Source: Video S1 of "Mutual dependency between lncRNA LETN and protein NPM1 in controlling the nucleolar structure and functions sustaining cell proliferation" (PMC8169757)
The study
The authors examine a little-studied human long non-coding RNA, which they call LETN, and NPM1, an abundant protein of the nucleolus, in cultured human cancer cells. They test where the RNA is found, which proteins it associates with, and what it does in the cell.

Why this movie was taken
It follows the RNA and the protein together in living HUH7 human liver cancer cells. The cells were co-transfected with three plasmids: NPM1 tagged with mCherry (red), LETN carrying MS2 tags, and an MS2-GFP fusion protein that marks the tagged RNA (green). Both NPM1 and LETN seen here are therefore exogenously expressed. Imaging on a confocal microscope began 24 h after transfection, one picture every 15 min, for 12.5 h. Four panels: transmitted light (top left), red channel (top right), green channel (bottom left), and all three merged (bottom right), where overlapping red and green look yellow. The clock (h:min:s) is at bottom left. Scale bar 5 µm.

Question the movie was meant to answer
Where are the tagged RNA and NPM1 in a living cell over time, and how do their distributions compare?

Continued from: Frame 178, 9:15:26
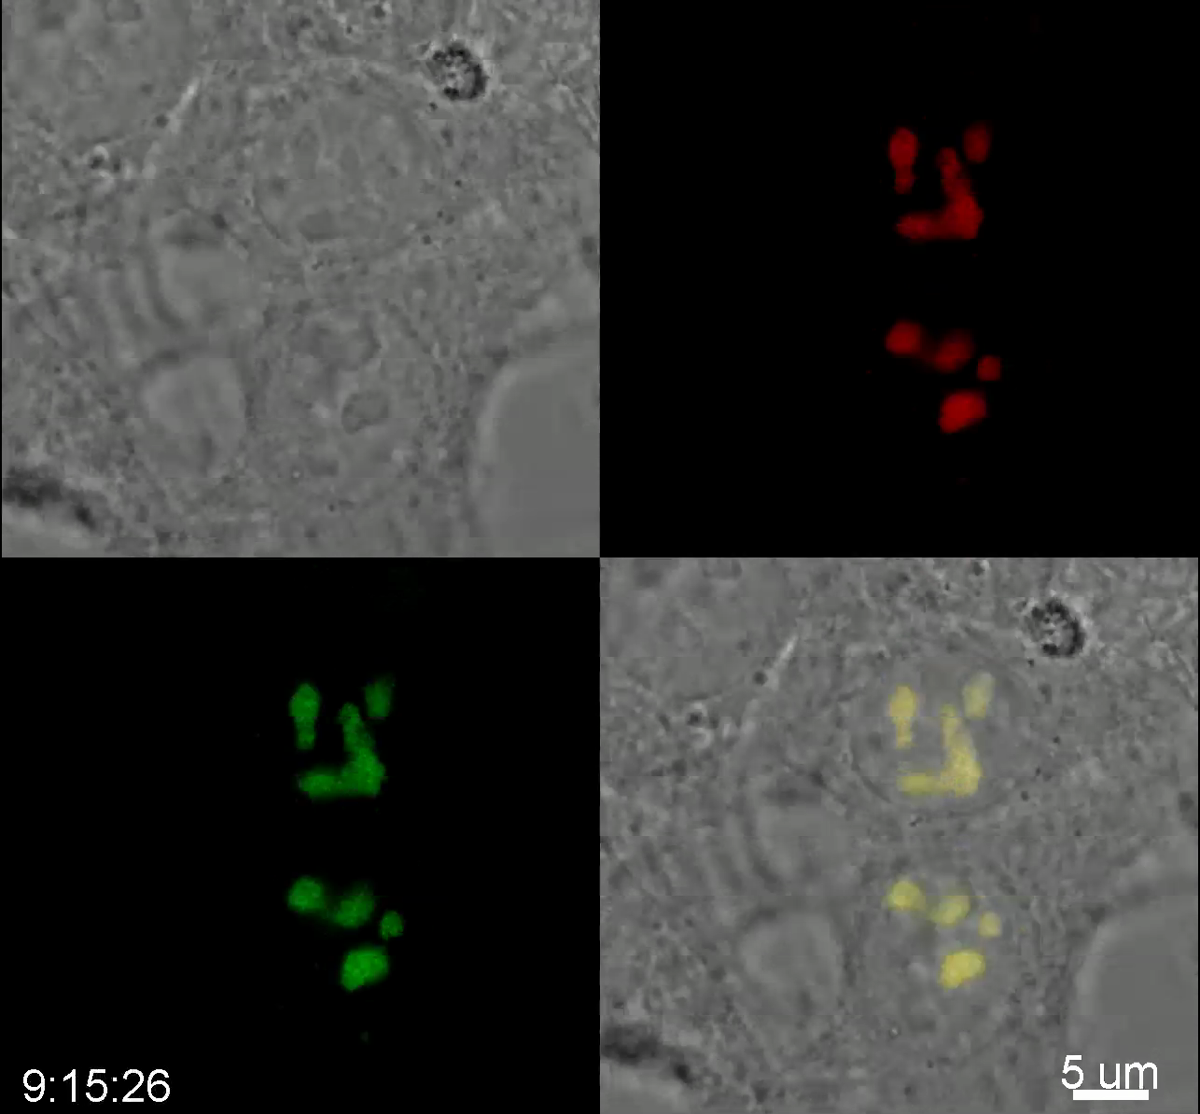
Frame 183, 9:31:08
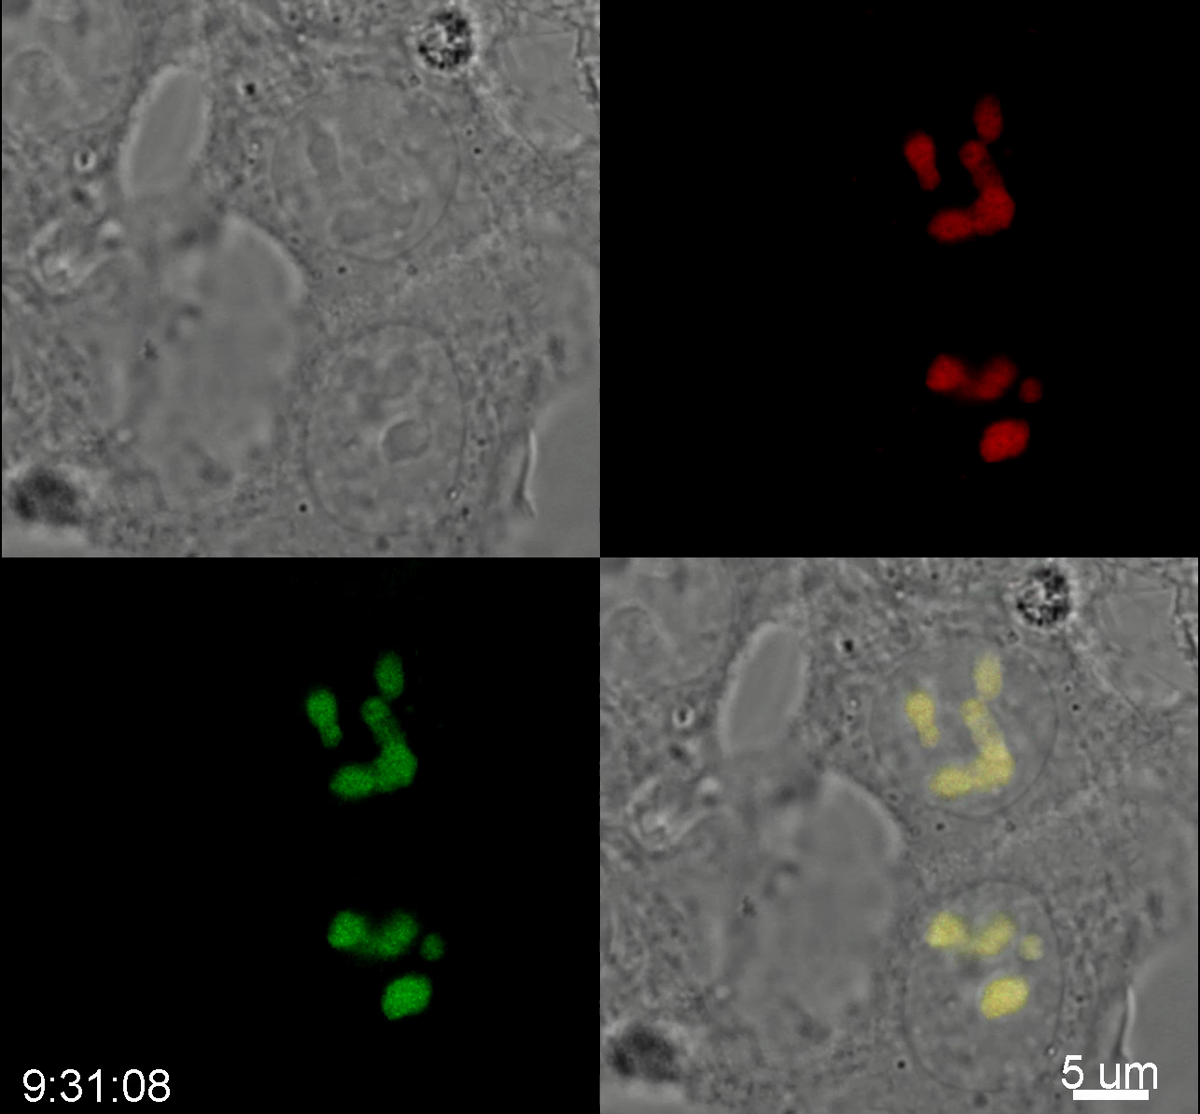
Both daughters now look like re-established interphase cells: smooth nuclear rims are sharp around each set of nucleoli, the upper nucleus roughly round and 12 µm across, the lower an oval of about 10 by 14 µm. Their nucleolar groups move about 2.5 µm farther apart, so the daughters probably continue to separate and spread.

The upper array turns back counterclockwise by about 12–20° with little change in its overall layout, while the lower turns less than 10°. This fits nuclei rocking back and forth, carrying chromatin-tethered nucleoli, rather than steady spin.

The upper L survives the change of focus, so its contact is more likely real. NPM1 and LETN still mark narrow necks between its lobes, suggesting that any fusion relaxes slowly. In the lower daughter, the shared V bridge brightens again. Its coming and going suggests a link passing through the focal plane, rather than fusion reversing.

LETN again matches NPM1 in every body and bridge.

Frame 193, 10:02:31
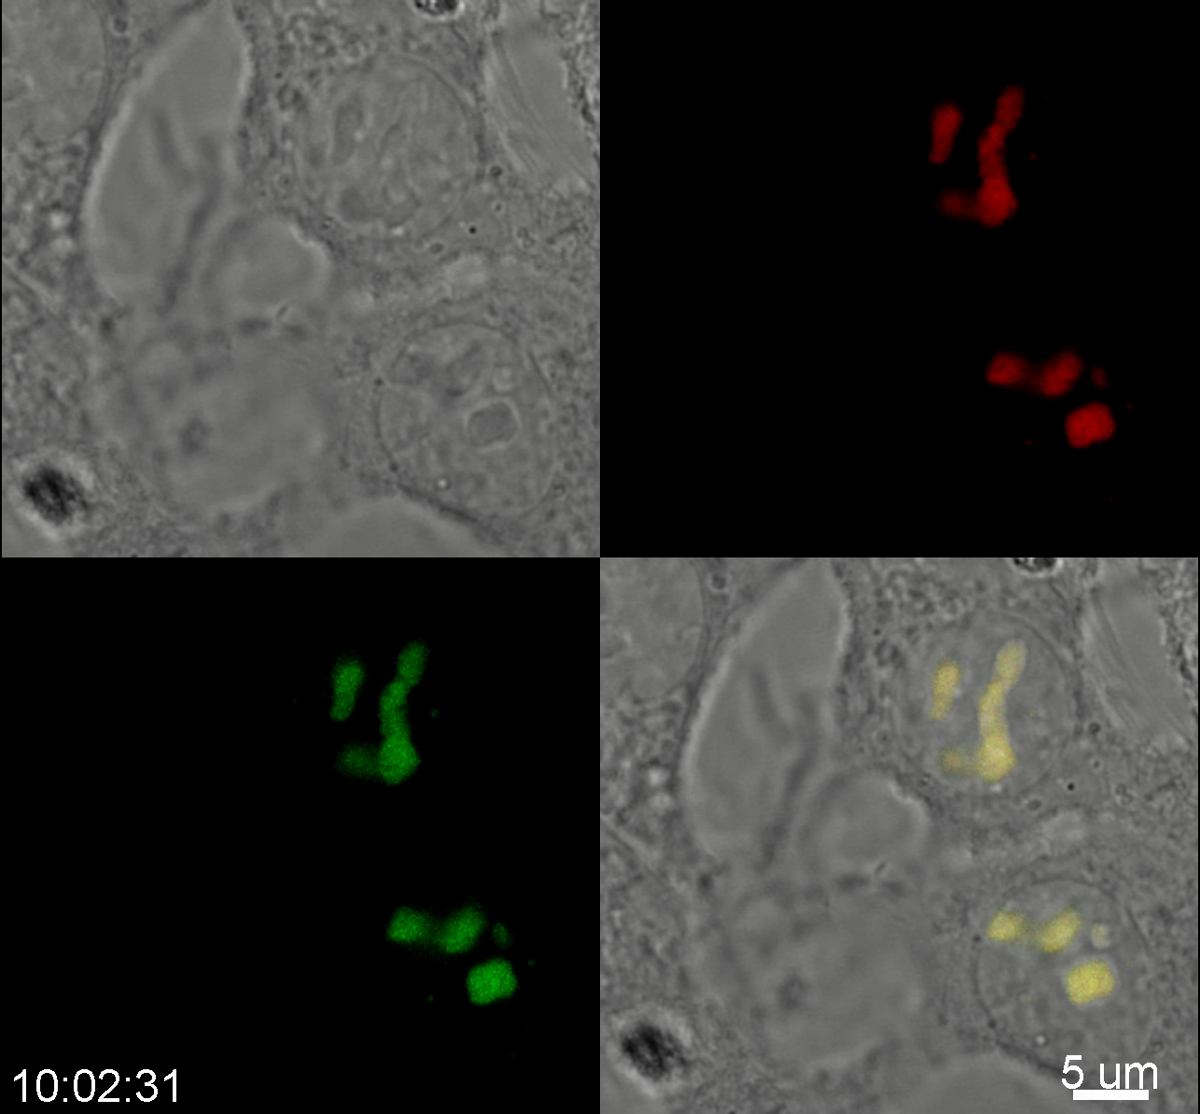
The daughters move independently. In the latest 15-min step the lower nucleus and its nucleoli shift about 4 µm sideways while the upper set barely moves, so common drift cannot explain it. The lower nucleus has become rounder since 9:31, probably as its cell spreads or migrates.

In the upper daughter, the array swings clockwise by about 10–25°, another rocking turn. NPM1 and LETN first dim in the upright of the L, then brighten there as the side arm fades. This see-saw fits tilt or a focal plane passing along a slanted structure better than loss of material. The formerly separate body at its tip now joins a continuous strand about 7 µm long, which could be coalescence or alignment in depth; it has not rounded.

In the lower daughter, the large nucleolus swings about 15–20° around the V, whose own axis barely turns. The array is therefore not strictly rigid in projection: nuclear tilt or local chromatin movement could explain this. LETN still matches NPM1 throughout.

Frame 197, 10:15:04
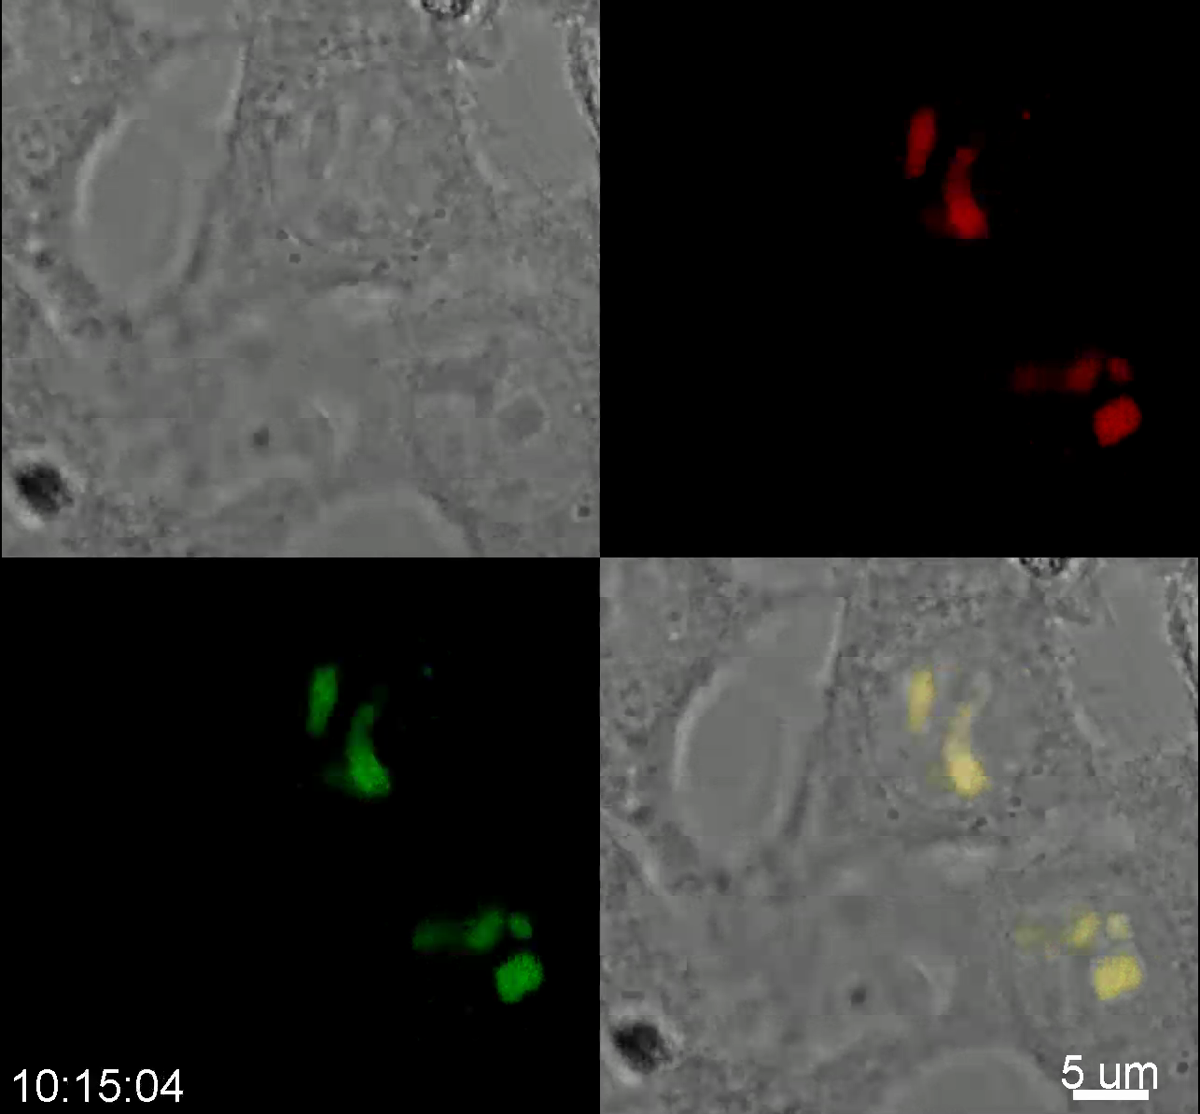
The daughters slide past each other: in the one new 15-min image, the upper nucleolar set shifts about 2 µm one way and the lower about 2 µm the opposite way. Common drift cannot do this, so the cells are probably still spreading or migrating independently. The gap between the sets widens by only about 1 µm, so most of the motion is sideways.

The lower nucleoli swing counterclockwise by about 10° as an array. One lobe of the V and its bridge fade while the small nucleolus on the far side brightens, a see-saw that fits nuclear tilt better than material exchange. The upper array barely turns, but the tip of its strand and its side arm fade, so whether the tip body truly fused remains untested.

The nuclear rims also blur, so focus has shifted. The large lower nucleolus stays bright and compact, which argues against a general loss of NPM1 or LETN. The two molecules fade and brighten together in each body, but the sisters no longer share the same balance: the upper daughter's LETN:NPM1 intensity ratio has slipped from about 0.97 at 9:15 to 0.85, while its sister's is still near 1. Unequal inheritance or expression of the plasmids could do this.

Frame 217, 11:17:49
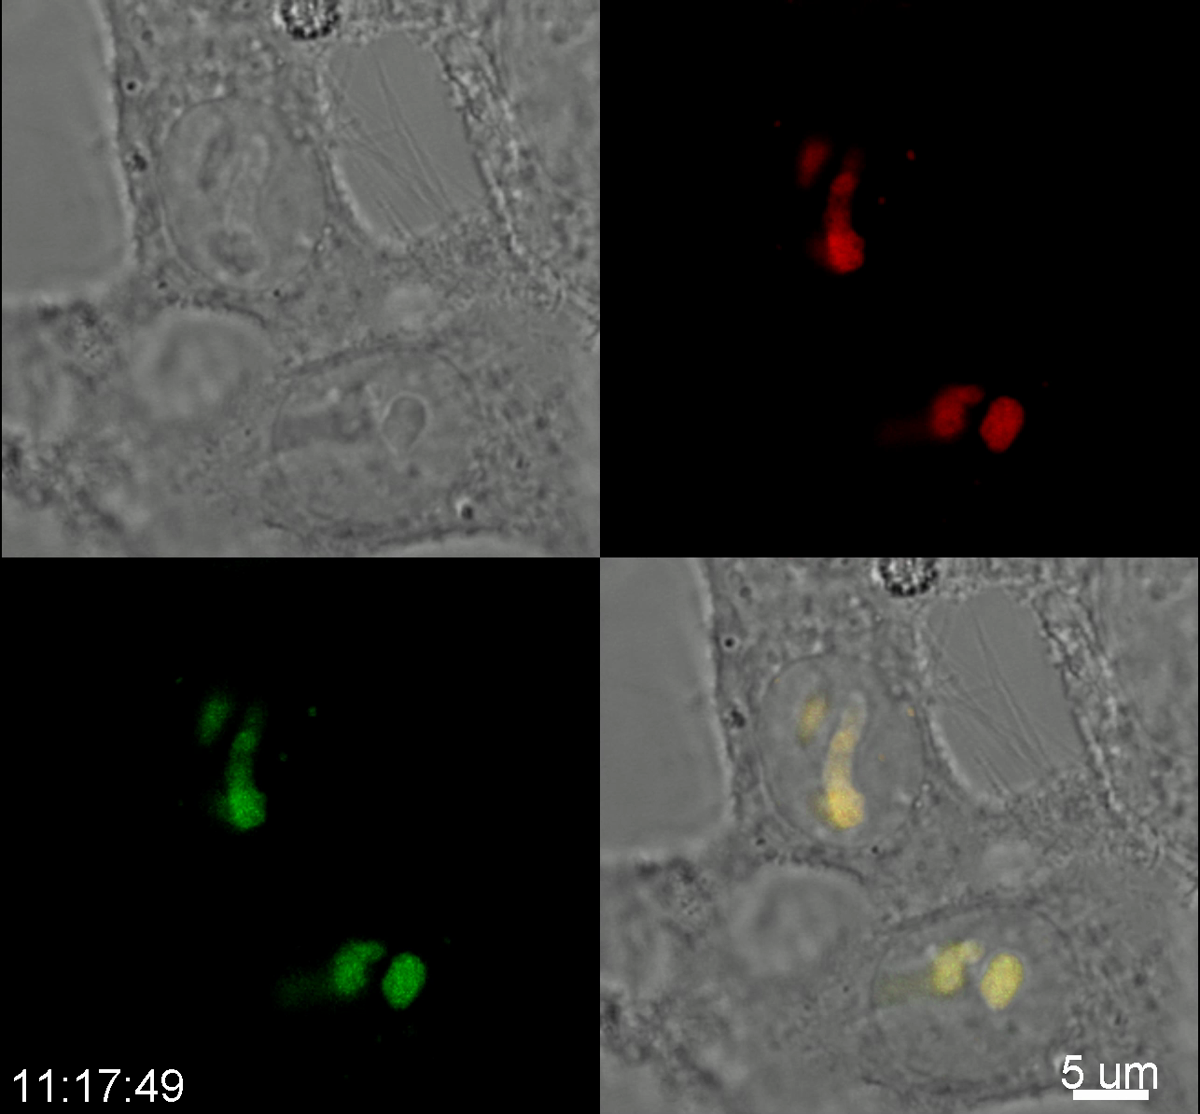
The lower daughter's nucleus probably turns as a whole: its nucleoli swing counterclockwise by about 45–50°, mostly in the last two new images, and the large nucleolus rotates its long axis by a similar amount. An array this coherent fits chromatin-held nucleoli carried by the nucleus, and weakens the earlier suggestion of local chromatin movement. The upper array rocks instead: it swings counterclockwise by nearly 20° by 10:46, then back by about 20° by 11:17, ending close to where it began. The daughters therefore remain independent; the roughly 8 µm shift at the end is mostly drift shared by surrounding cells.

In the lower daughter, the small round nucleolus, separate until 11:08, now continues into the rebrightened V lobe as a hook containing NPM1 and LETN. This may be coalescence, but the simultaneous turn and focus change could align them in depth.

The upper strand, about 8 µm long, also appears continuous in transmitted light within a sharp nuclear rim, strengthening the case for a joined tip, still unrounded. There LETN keeps NPM1's outlines, but its ratio to NPM1 falls further, to about 0.80 against 0.96 in the sister. Both cells receive the same imaging, so bleaching is a poor explanation.

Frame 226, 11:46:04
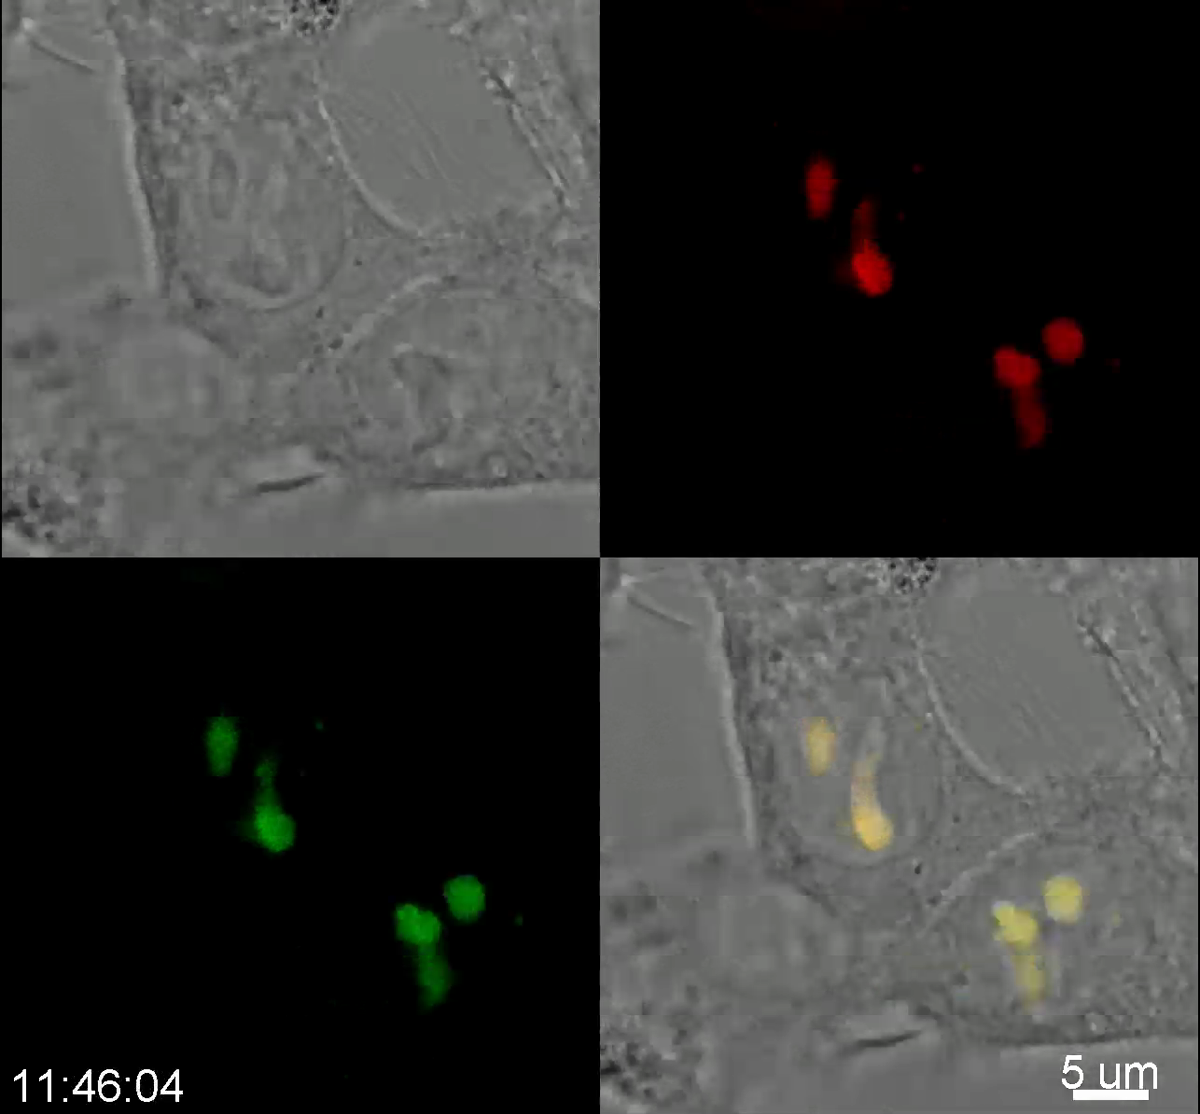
The lower daughter's nucleus keeps turning counterclockwise as its cell moves. Its nucleoli swing by about 30–70°, mostly in the last 15-min step; this spread implies tilt or some internal bending as well as rotation. The upper array turns only about 10–15°. The lower nucleoli also shift about 6 µm relative to the upper set, bringing the nuclei closer together, so the daughters' separation is not steady.

In the lower daughter, NPM1 and LETN brighten together in a tail about 4 µm long. A matching structure was already visible in transmitted light, so it probably came into focus rather than formed anew. The hook becomes a two-lobed body still joined to the tail; fusion remains unproven.

In the upper daughter, both molecules fade along the strand, yet transmitted light still outlines it, arguing against breakage. There the balance moves further toward NPM1 through changing focus, with a LETN:NPM1 ratio of about 0.75 against 0.94 in its sister. In its brightest nucleolus NPM1 is well above its 9:15 level while LETN has gained much less, so faster NPM1 build-up contributes, as unequal plasmid inheritance or expression would produce. Both molecules still mark the same nucleoli.

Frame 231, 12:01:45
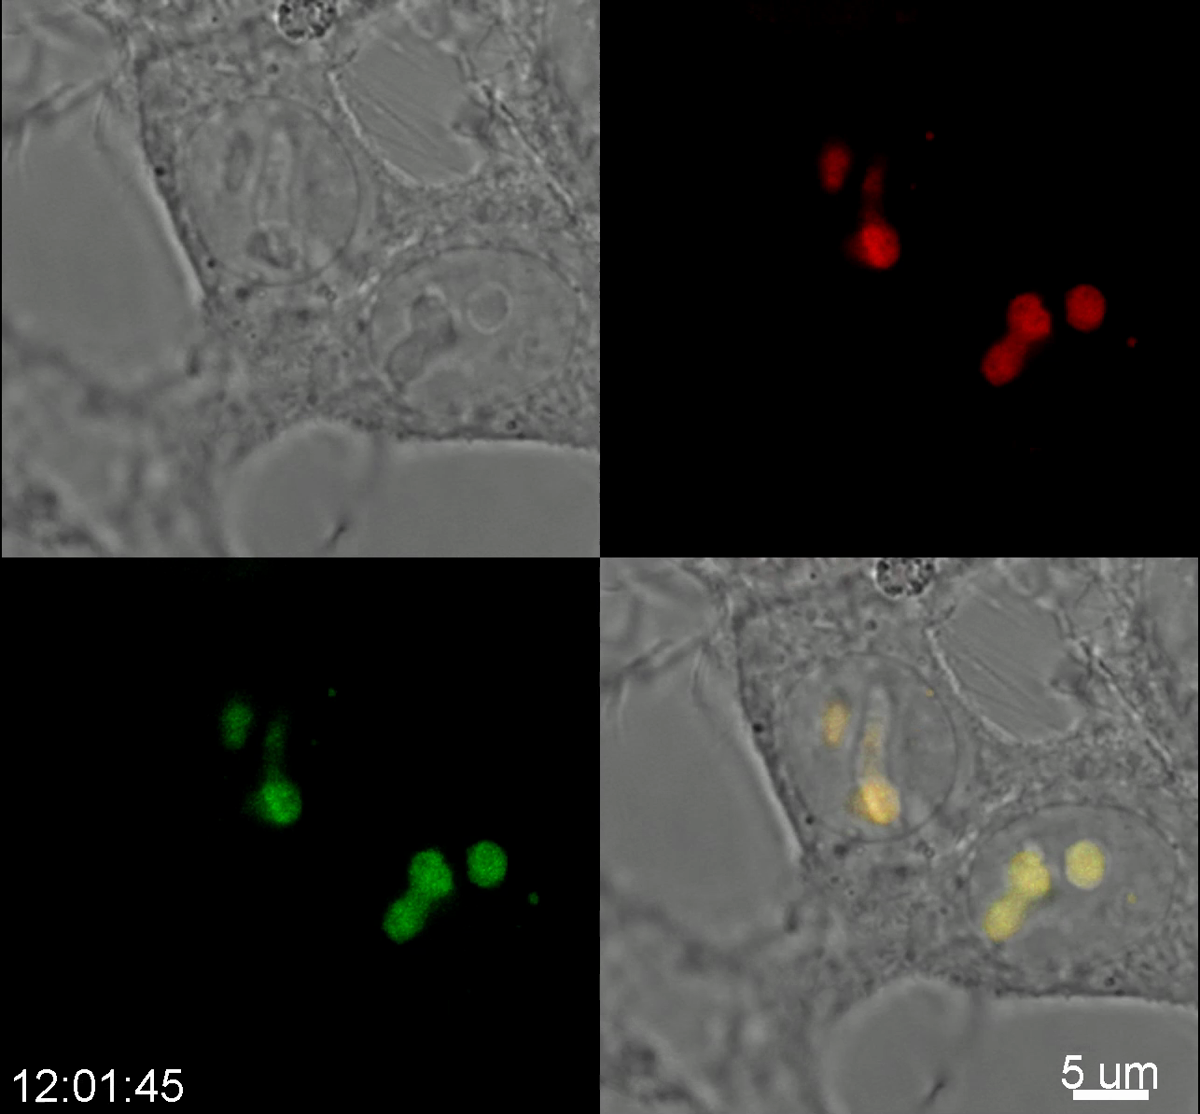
The lower daughter's nucleus reverses direction in this 15-min image: its large round nucleolus and a faint speck inside the nuclear rim both swing clockwise by about 15–20° around their neighbours, while the tail of the two-lobed nucleolus swings nearly 50°. The shared part of the turn fits another rocking of the nucleus. The tail's extra swing suggests tilt, or bending where it joins the body. The upper array turns less than 5°, so the daughters still move independently.

NPM1 and LETN now brighten together along the lower tail, giving a dumbbell with a rounded end. Transmitted light shows the same continuous shape within a sharp nuclear rim, so a true join is more likely, although focus has changed. The round nucleolus beside it remains separate.

In the upper daughter, the strand is still outlined in transmitted light while both molecules remain dim along it, and the merge stays tilted toward NPM1. Even the tiny specks contain both, so LETN matches NPM1 in bodies of very different size.

